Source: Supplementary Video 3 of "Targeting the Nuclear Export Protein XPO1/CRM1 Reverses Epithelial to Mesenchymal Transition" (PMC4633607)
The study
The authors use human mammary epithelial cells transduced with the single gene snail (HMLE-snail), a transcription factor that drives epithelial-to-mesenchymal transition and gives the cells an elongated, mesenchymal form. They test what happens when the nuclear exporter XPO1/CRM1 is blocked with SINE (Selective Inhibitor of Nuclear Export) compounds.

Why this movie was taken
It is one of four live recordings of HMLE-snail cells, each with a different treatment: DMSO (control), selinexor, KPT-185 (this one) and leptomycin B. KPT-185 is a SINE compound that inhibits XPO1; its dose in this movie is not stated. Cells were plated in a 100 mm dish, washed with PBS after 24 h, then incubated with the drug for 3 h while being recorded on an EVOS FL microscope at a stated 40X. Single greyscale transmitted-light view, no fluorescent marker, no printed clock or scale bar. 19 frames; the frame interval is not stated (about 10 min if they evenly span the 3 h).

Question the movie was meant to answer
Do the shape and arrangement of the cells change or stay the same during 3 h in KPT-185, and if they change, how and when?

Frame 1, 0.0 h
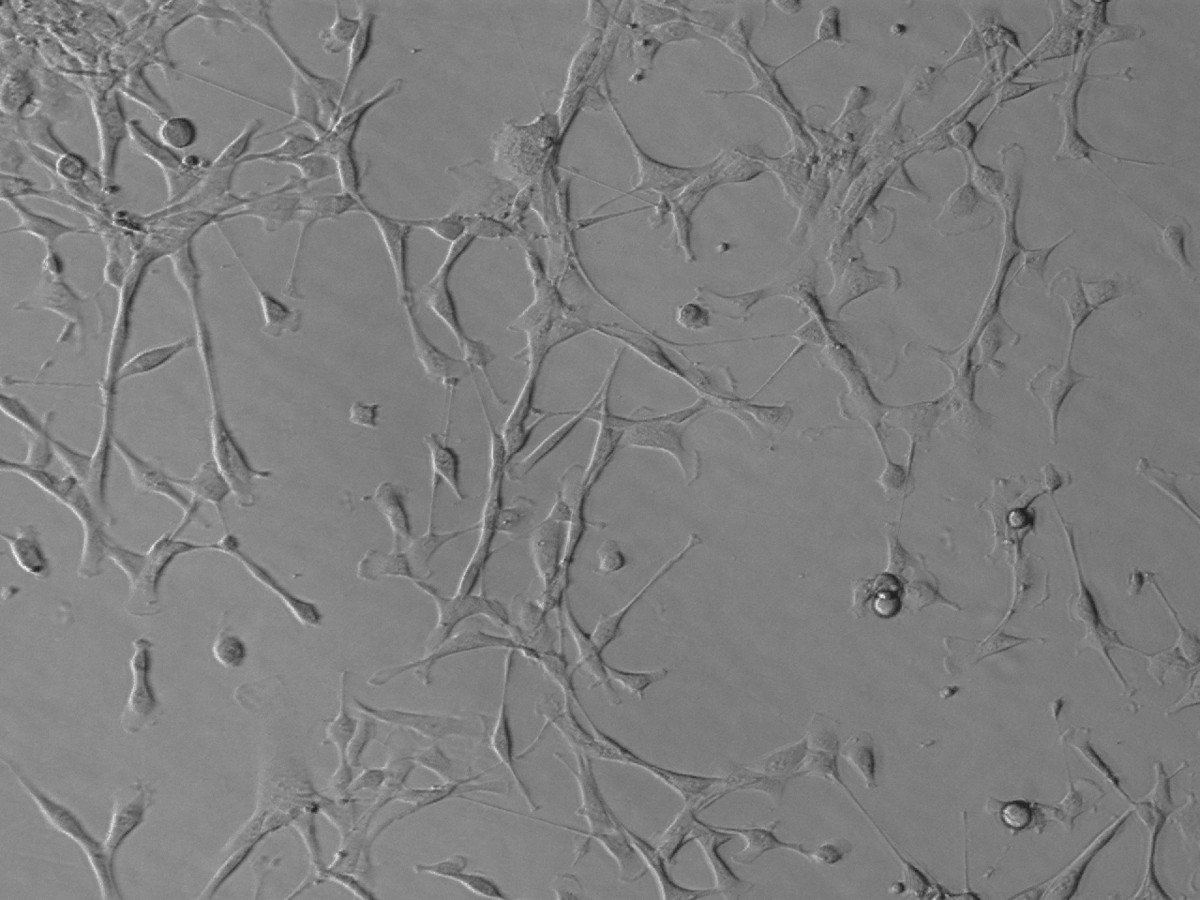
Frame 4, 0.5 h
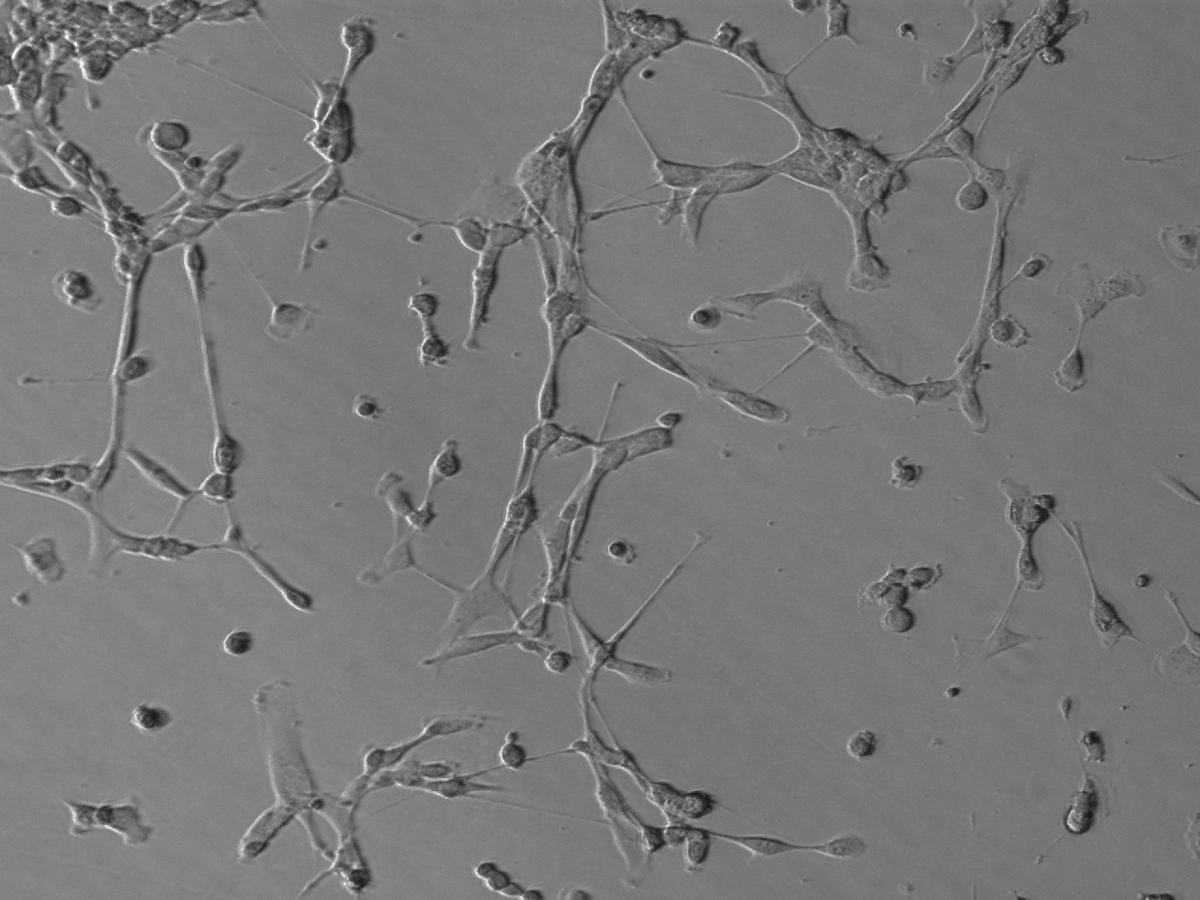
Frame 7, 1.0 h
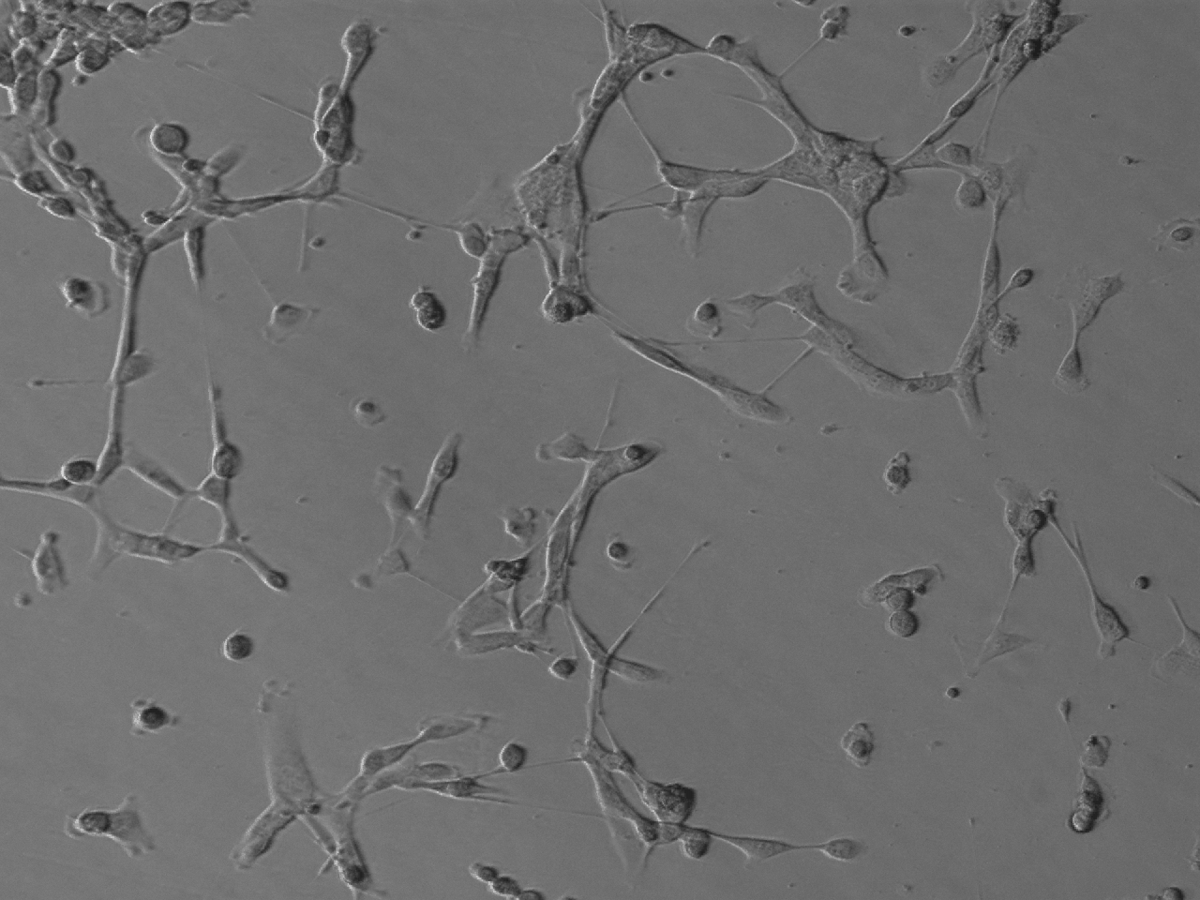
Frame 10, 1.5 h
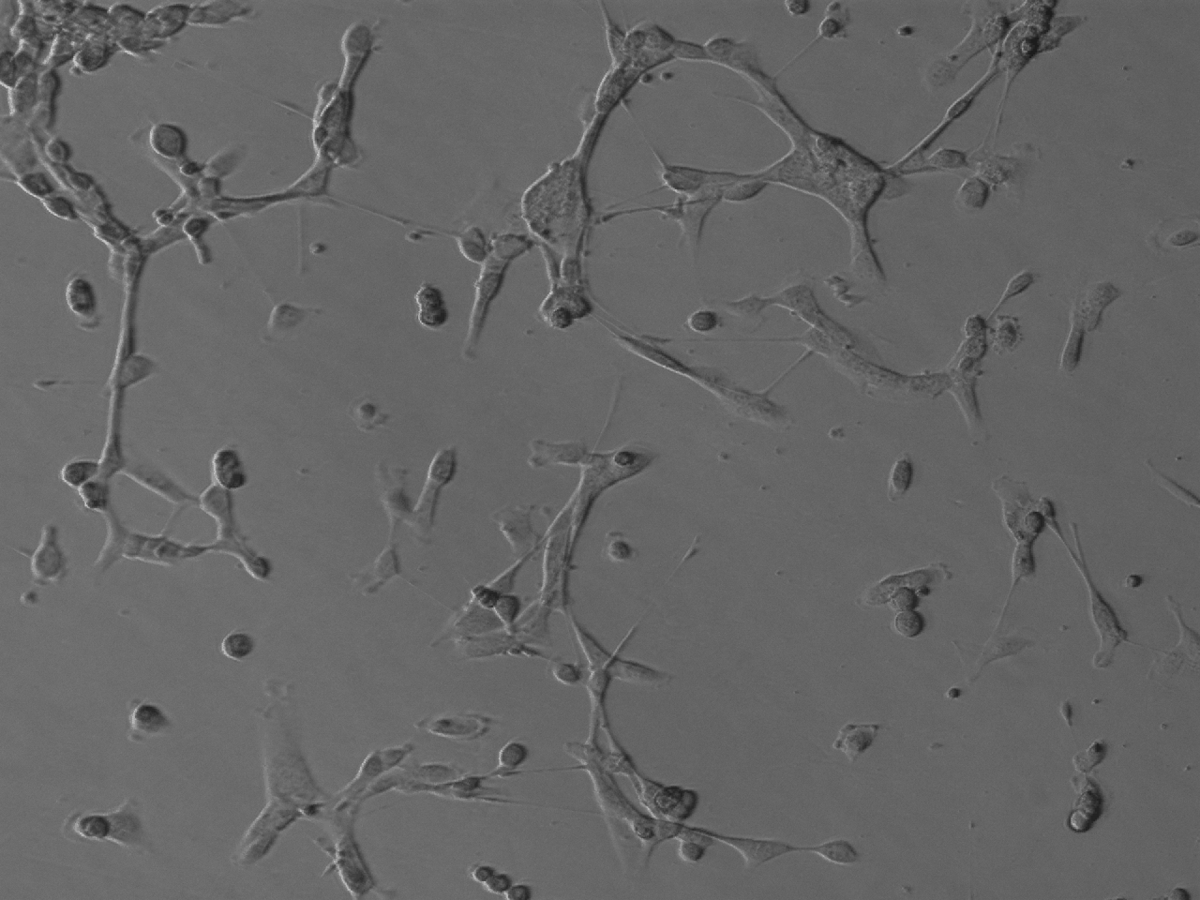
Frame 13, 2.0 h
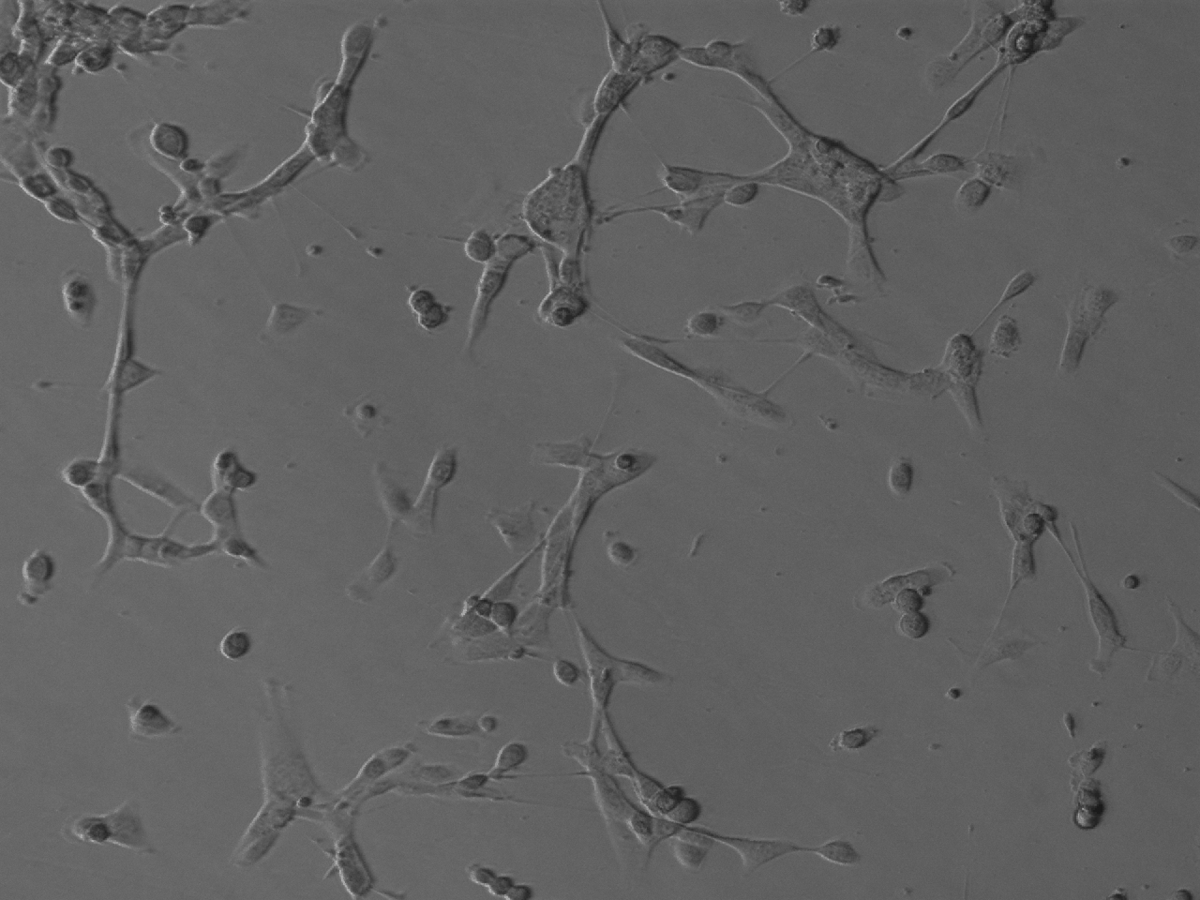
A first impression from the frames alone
Field-wide contraction almost complete within one frame interval, very early for an export block. Seen: between frames 1 and 2 many spread edges withdraw and spindle cells round up, and change is much slower after frame 3. Known: shape control through altered transcription normally takes longer than minutes, although loss of a short-lived cytoplasmic regulator can be quicker. Inference: the onset resembles acute Rho/myosin activation or acute loss of adhesion more than reversed EMT. Candidate causes are fast XPO1-dependent loss of a cytoskeletal regulator, an off-target thiol reaction, or cooling and divalent-ion loss at the wash. My notes record no such contraction in the DMSO dish, which argues against the last cause but rests on one dish.

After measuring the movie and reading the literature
Early cell retraction with XPO1 inhibitors, clock uncertain
In 3 of 3 filmed dishes given a nuclear-export blocker, spread cells pulled in their edges and rounded up mostly within the first few frames, while the 1 solvent dish changed little; but a still in the paper's supplement conflicts with the movie clock, so 'within minutes' and the cause are both untested.

Tests that would settle cause are missing and cannot be run here: replicate DMSO dishes, inactive KPT-301 at onset, drug without a wash, C528S cells, a myosin or export reporter, and a printed clock.

What is seen: HMLE-snail cells in KPT-185 pull in at the start. Between frames 1 and 2 fan edges withdraw, spindles become blebbing balls, and strands mark where cells had been. It is field-wide: 19 of 20 tiles lose cell area; 19.8% of the covered area is vacated and 9.9% gained. Drift, repeated frames and brightness do not explain it.

The first reader overstated the abruptness. In KPT-185 the second interval removes about as much as the first; the first gives 39% of the six-interval loss, the first two 71%, the first three 82%. LMB is the abrupt case (84%), selinexor intermediate (61%). Strong early retraction thus occurs in 3 of 3 inhibitor dishes. The 1 DMSO dish loses only 1.6% at first, but its small decline is front-loaded too, and its start after the wash is unknown. That leaves room for a handling component.

Blebs, broken links and strands, with no epithelial sheet, look like contraction or lost adhesion rather than finished EMT reversal. Under LMB, covered area recovers from 0.758 to 0.804 and some cells flatten again; KPT-185 and selinexor show no net recovery, so reversibility is one movie of three. Rho or myosin is inference.

The timing claim has a serious problem. In Supplementary Figure 1 the LMB '0 hrs' panel is movie frame 1, smear included; the '3 hrs' panel matches frame 5 of 19 in contacts, tails and clump layout, not frame 19 (by eye). Either the still was taken at about 40 min and mislabelled, or frames are about 45 min apart. The dose also disagrees, 300 against 500 nM. Whether KPT-185 shares that clock is unknown. 'Within minutes' cannot be asserted, and the argument that the change is too fast for transcription weakens.

Cause: agreement of three inhibitors favours XPO1, and KPT-301 does not round cells at 24 h, but onset was not tested. Off-target reactivity, vehicle and wash shock remain open. I favour acute drug-associated contraction (60%), about 35% through XPO1.

The source paper, the nearest known work, already reports and shows the shape change as MET at 3 h. What is left is the measured time course, LMB's partial recovery and the clock conflict. Searches found no report of acute contraction by XPO1 inhibitors. Decisive test: perfuse drug, KPT-301 and matched vehicles on a warmed stage without a wash, in wild-type and C528S cells.

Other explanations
1. XPO1-dependent loss of a cytoplasmic regulator, about 35%. For: 3 of 3 inhibitor dishes. Against: no regulator tested; one candidate, the RhoGAP DLC1, is trapped in nuclei by LMB but its focal-adhesion pool stays (PMC3180446).
2. Wash/medium-change shock (cooling, PBS divalent loss, fresh-medium factors), 35%. For: all dishes were washed before imaging (legends); decelerating from frame 1; DMSO also front-loaded, though small; LMB cells partly re-spread. Brightness decline in KPT-185 and DMSO could be lid condensation (weak inference). Against: DMSO lost only 1.6% in the first step; but that is one dish with an unknown start.
3. Off-target thiol chemistry, overdose or vehicle, about 25%. For: LMB and SINEs are thiol-reactive (established knowledge); LMB dose is 500 nM in the video legend but 300 nM in the Supplementary Fig 1 caption for the same field; SINE doses unstated; vehicle need not equal the DMSO control. Against: KPT-301 does not round cells at 24 h, which says nothing about onset.
4. True reversed EMT through snail loss, under 5% for the first step. Against: blebbing, broken links, no sheet. Speed is weaker evidence than the first reader assumed because the clock is disputed.
5. Optical, focus or splice artefact, about 1%. Against: objects lose processes and move, and stay retracted in later frames.

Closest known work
Nearest: PMC4633607 (source, opened): same cells, drugs and direction of shape change, with these movies cited; it reads this as EMT reversal at 3 h. What is left as new is only the measured time course (front-loaded, not one-step in KPT-185), the partial LMB recovery, and the conflict between the '3 hrs' still and the movie.
PMC3180446 (opened, passages): LMB traps the RhoGAP DLC1 in nuclei, a possible link from export block to Rho; differs because focal-adhesion DLC1 remained and no acute contraction is in the passages read.
PMC2705188 (opened, passages): cells without microtubules contract for hours through RhoA, then flatten; different drug, no export block.
PMC5669877 (opened, passages): later XPO1 paper citing the FBXL5/EMT result; nothing on early shape in the passages read.
PMC5425256 (abstract opening only): virus-induced ROCK-dependent contraction; different trigger.
PMC4283114 (abstract opening only): SINE compounds reduce prostate-cancer cell migration and invasion; no early shape change mentioned there.

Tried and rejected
Drift, splicing and focus as the cause. Dark-body counts as the main measure: coarse, and the KPT-185 rise is not sustained. Late slow area loss as continuing biology: confounded by brightness fall. DMSO division as an independent clock: one cell cleaves at about frame 3 and its daughters stay round to frame 13, compatible with either clock. File timing: only PNG frames available. Seven searches returned no report of acute contraction by XPO1 inhibitors, but they cover open titles and abstracts only.

